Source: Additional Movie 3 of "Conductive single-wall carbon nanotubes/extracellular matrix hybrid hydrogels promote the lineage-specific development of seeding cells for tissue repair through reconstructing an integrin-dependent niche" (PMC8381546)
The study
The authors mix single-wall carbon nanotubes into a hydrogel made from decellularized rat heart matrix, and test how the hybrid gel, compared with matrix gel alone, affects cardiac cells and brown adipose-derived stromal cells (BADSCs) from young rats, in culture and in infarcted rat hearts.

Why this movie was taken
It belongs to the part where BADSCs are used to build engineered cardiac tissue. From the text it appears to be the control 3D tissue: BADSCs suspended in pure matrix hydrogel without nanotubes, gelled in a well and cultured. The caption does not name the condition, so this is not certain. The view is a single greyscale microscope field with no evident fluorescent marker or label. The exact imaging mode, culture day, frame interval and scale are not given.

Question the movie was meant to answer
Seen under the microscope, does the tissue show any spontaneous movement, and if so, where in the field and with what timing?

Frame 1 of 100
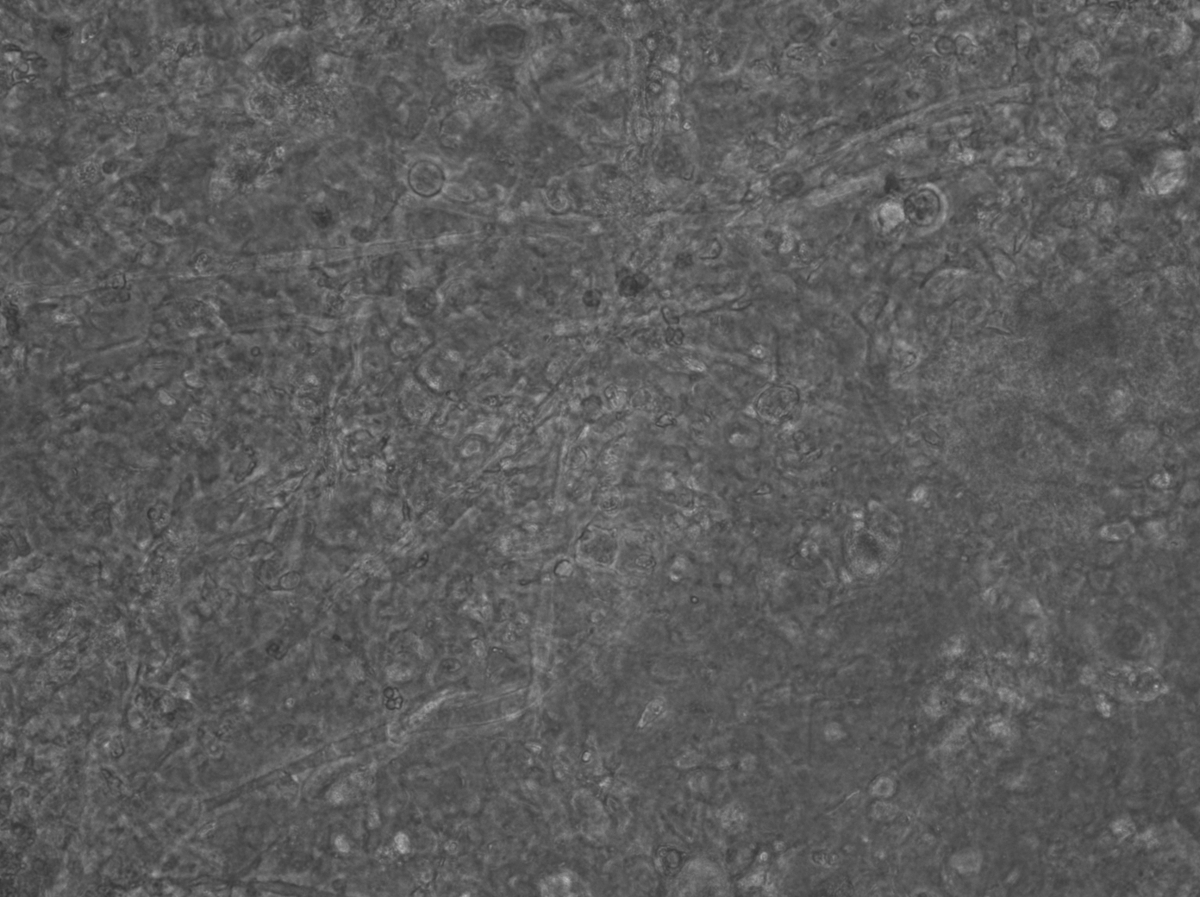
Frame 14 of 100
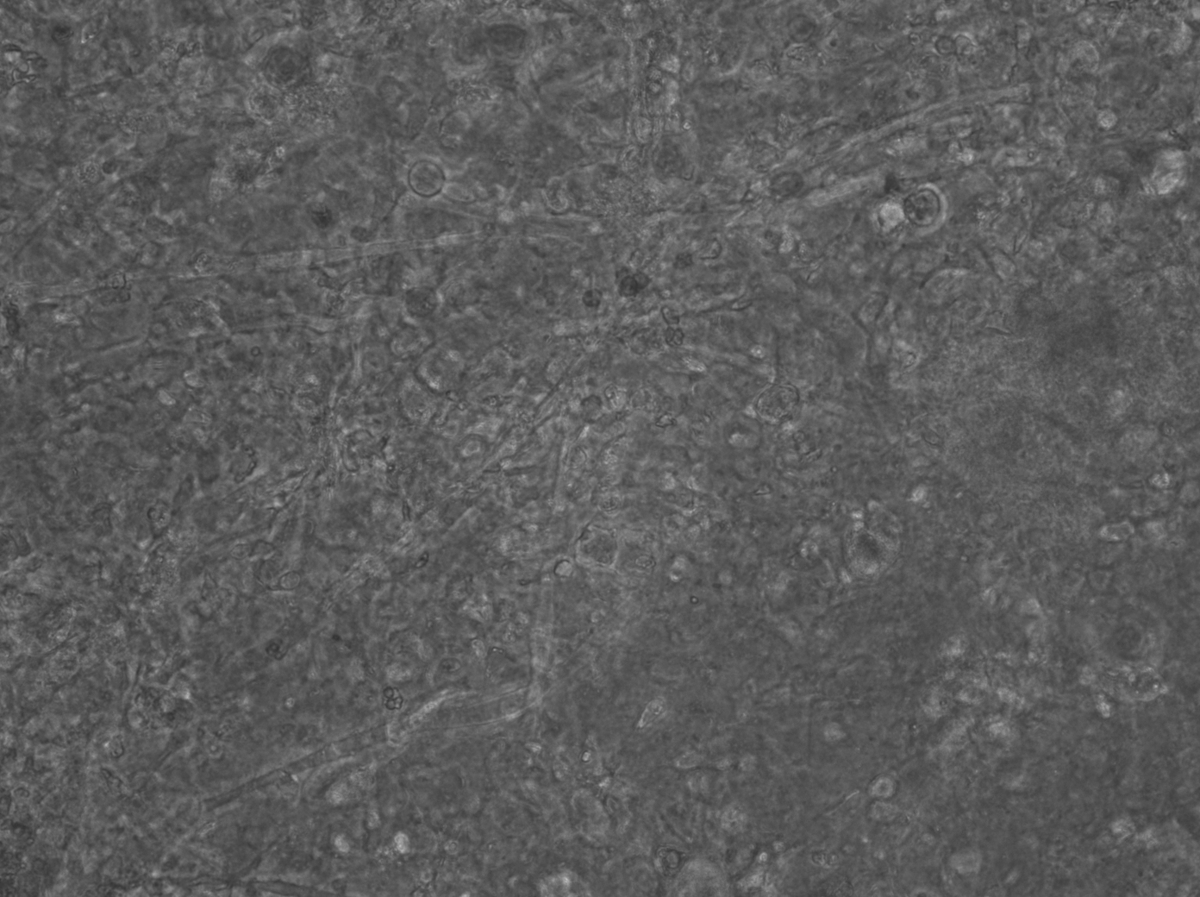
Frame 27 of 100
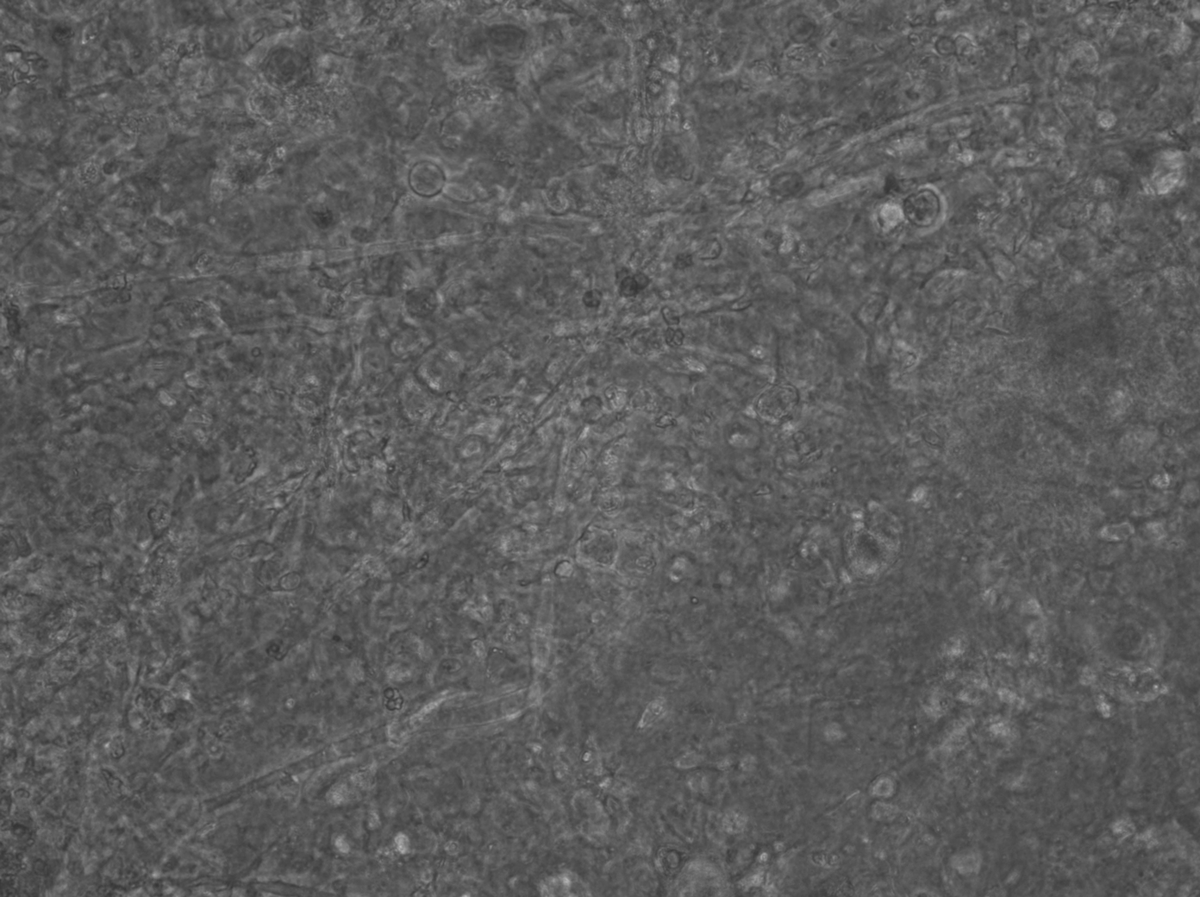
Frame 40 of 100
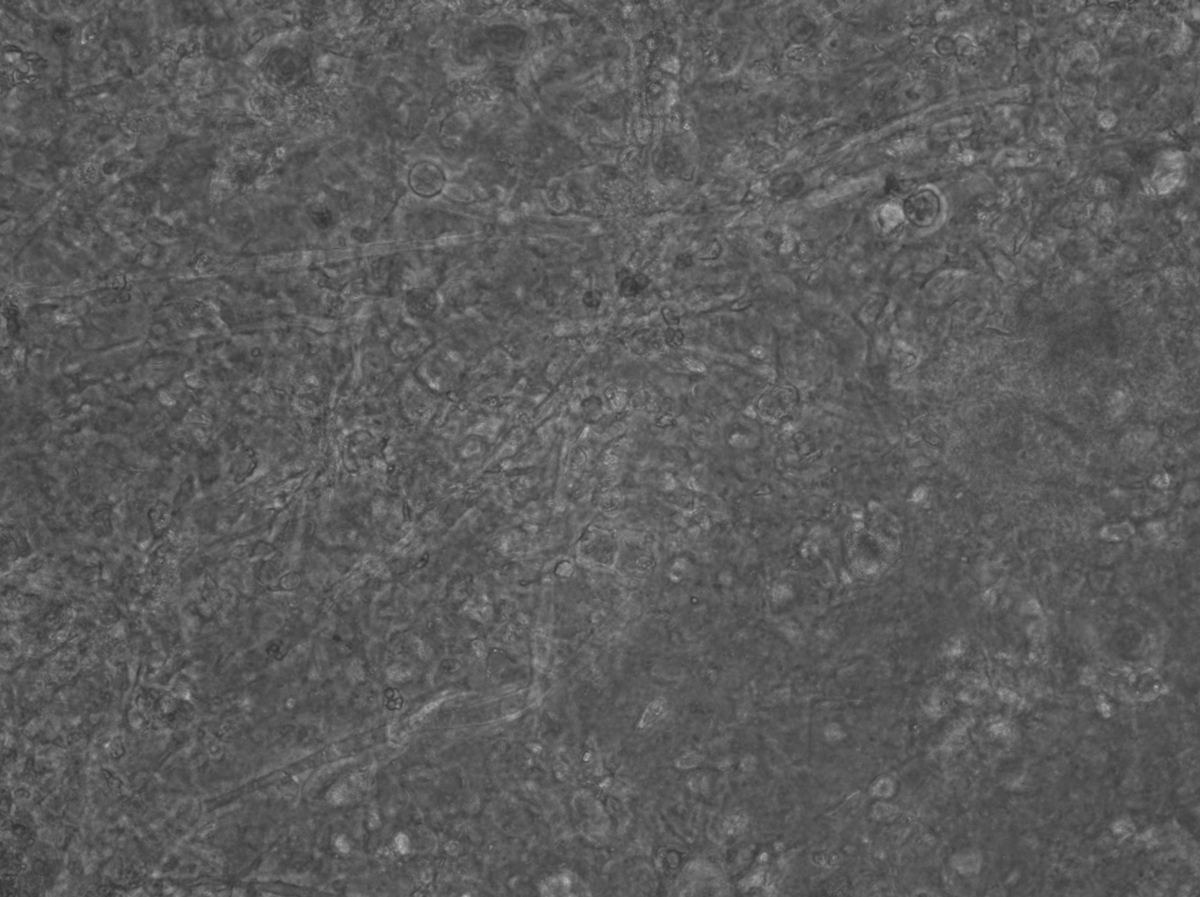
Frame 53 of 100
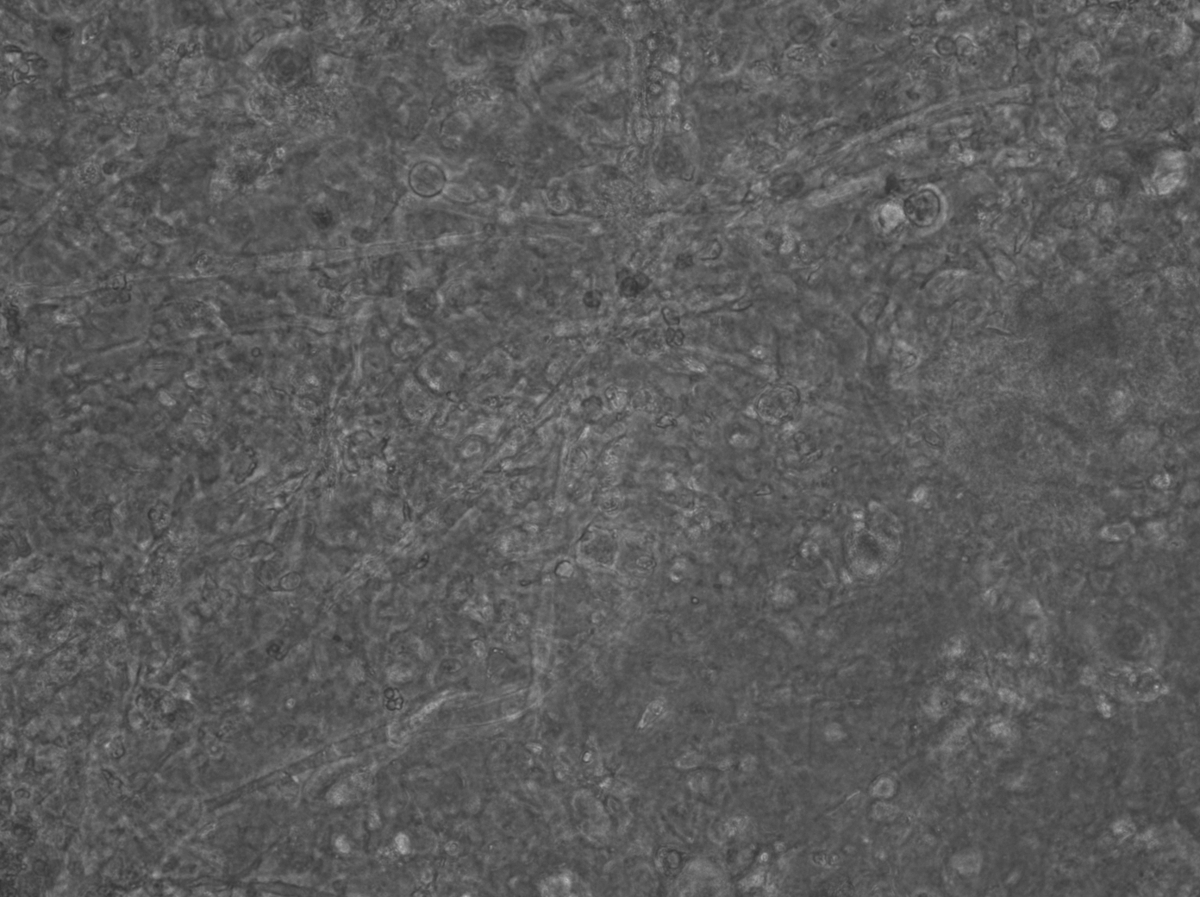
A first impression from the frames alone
The slow-pull, fast-release beat may be a normal heartbeat seen stroboscopically and in reverse. The notes record inward pulls lasting about two to eight frames and releases usually lasting one to three. Cardiac muscle normally does the opposite, shortening fast and relaxing more slowly. If the frame interval is slightly shorter than a whole number of beat periods, each frame samples a slightly earlier phase, so a normal beat plays backwards as a slow pull and a sudden release. The slow reshaping of granular cells within 100 frames fits widely spaced frames. On this reading, an apparent cycle of P frames means n minus 1/P true beats per frame. Lengthening from 11 to 16 frames would then be a small rise in true rate (about 0.91 to 0.94 beats per frame if n is 1), and not a slowing. The apparent irregularity would be a magnified view of a nearly regular pacemaker. The alternative is real tonic tension that builds and then lets go.

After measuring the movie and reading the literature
Backward-looking heartbeat may be a slow-camera artefact
In one control movie, a strip of stem-cell tissue pulls in slowly and lets go suddenly in seven of seven cycles, the opposite of a normal heartbeat; a normal beat filmed with frames too far apart, so that it plays backwards, is the likeliest explanation but could not be tested because the frame interval is missing.

The test that would decide this cannot be run: the movie's frame interval is missing. What follows concerns one movie of one tissue.

Heart muscle normally shortens quickly and relaxes more slowly. In this control tissue, brown-fat stromal cells in plain matrix gel, the order is reversed in seven of seven cycles of the main movement. Optical flow shows one dominant component (77% of variance): the upper-left and upper-right strands move toward each other and the lower junction moves up, by 1-2.4 px. The pull takes 1.4-3.7 frames and the release 0.6-2.0. Drift, brightness and duplicated frames do not explain it. That much is seen.

The cause is inferred. The likeliest, at about 0.55, is that a normal beat was sampled just under once per beat and so plays backward. A simulated normal twitch sampled that way gives step skew -1.57 (range -2.12 to -0.95), against -1.67 measured and +1.60 for real-time sampling. This shows aliasing is sufficient, not that it happened; a truly slow pull would have the same skew. Small beat-to-beat jitter also reproduces the irregular cycles, and longer cycles have longer pulls (rho 0.83, n=6).

The paper's two other movies, nanotube-gel tissues at about nine frames per beat, lean the normal way in 26 of 36 and 40 of 49 beats. They differ in gel and camera. Three granular cells reshape during the movie, which, with assumed size and speed, suggests at least about 0.3 s per frame; calcium traces in the paper cycle roughly every 1-2.5 s.

Several results weigh against. A second, weaker rhythm is not significantly reversed (11 of 15 events, p=0.21). Asymmetry tests on independent components were mostly negative. Pull lengths vary, and tend to alternate, more than simple folding predicts. Near-locking is a coincidence. The supposed lengthening of cycles is not significant (p=0.21). A real slow pull with sudden release, as known in isolated myofibrils, stays at 0.25, and a slow beat stored in reverse at 0.1.

The paper says only that local beating was visible under the microscope; it gives no waveform or rate in what I could read, and its supplementary figures S12-S13 were unavailable. That strobed imaging of beating hearts can mislead is already in print. The practical point is narrow: beat rate, regularity and contraction speed should not be read from this movie until its frame interval is known.

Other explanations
1. Real slow contraction with quick release (SPOC-like oscillation or stromal/smooth-muscle-like pulling). About 0.25. For: it is the face-value reading of 7 of 7 cycles, and a sawtooth with quick lengthening is known in SPOC (PMC7532212). Against: SPOC there is in isolated myofibrils; myofibroblast calcium cycles peak at 65-84 s with short-range (about 400 nm) contractions (PMC3653915); sibling tissues mostly beat in the normal order. Nothing measured here excludes it.
2. Adequately sampled slow normal beat stored in reverse frame order. About 0.1. For: same waveform, no near-lock needed. Against: no independent sign; needs a beat of several seconds on the cell-creep clock. Not excluded by the pixels.
3. Drift, focus, illumination or spliced frames. Under 0.03: motion is opposed within one frame, drift below 2 px, flat brightness, no duplicates.
4. Passive stretching or recoil from an active site out of view. About 0.03. Inward motion on both sides of a compression zone argues for shortening in view.
Remainder: none of these.

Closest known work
Nearest: PMC7720908 (opened) warns that strobed imaging of a beating zebrafish heart is subject to aliasing, so apparent motion cannot be trusted. Same principle; their heart was sampled fast enough, and no reversed twitch is shown. What is left as new is only this instance: one published control movie whose beat has a backward shape.
PMC3984432 (opened): human iPSC cardiomyocytes at 30 frames/s; contraction shorter than relaxation in the table rows seen (e.g. 451 against 571 ms, 164 against 202 ms). Normal order; no undersampling.
PMC7532212 (opened): SPOC sawtooth with quick lengthening; same shape as the face-value reading, but isolated myofibrils.
PMC3653915 (opened): slow myofibroblast cycles, single cells.
PMC6854924 (opened): BADSCs on heart-matrix gel, calcium transients; no motion waveform in passages read.
PMC5290532 (opened): beating rat adipose cells, 25 frames/s; no reversed waveform in passages read.
PMC7687892 (abstract only): rapid sarcomere lengthening in warmed neonatal rat cardiomyocytes.

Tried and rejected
Whole-image registration: only drift, does not isolate the beat. ICA: mixed the sources; asymmetry p=0.27, 0.27, 0.19, 0.99, 0.01 for five components. Texture centroids did not follow the granular cells (locked on static neighbours), so their shift is a visual estimate. Duty cycle as an aliasing test: 0.18 and 0.22 of the apparent cycles, suggestive but resting on 1-2 frame widths. Component rates differ 2.28-fold at face value, 1.11-fold if n=1 for both; assumes n. Slowing trend not significant. Second-component reversal not significant. Failed scripts repeated (then 17 and 33). File metadata not in the decoded folders. Not run: exposure-blur test (displacements of about 2 px are too small) and a back-step count.

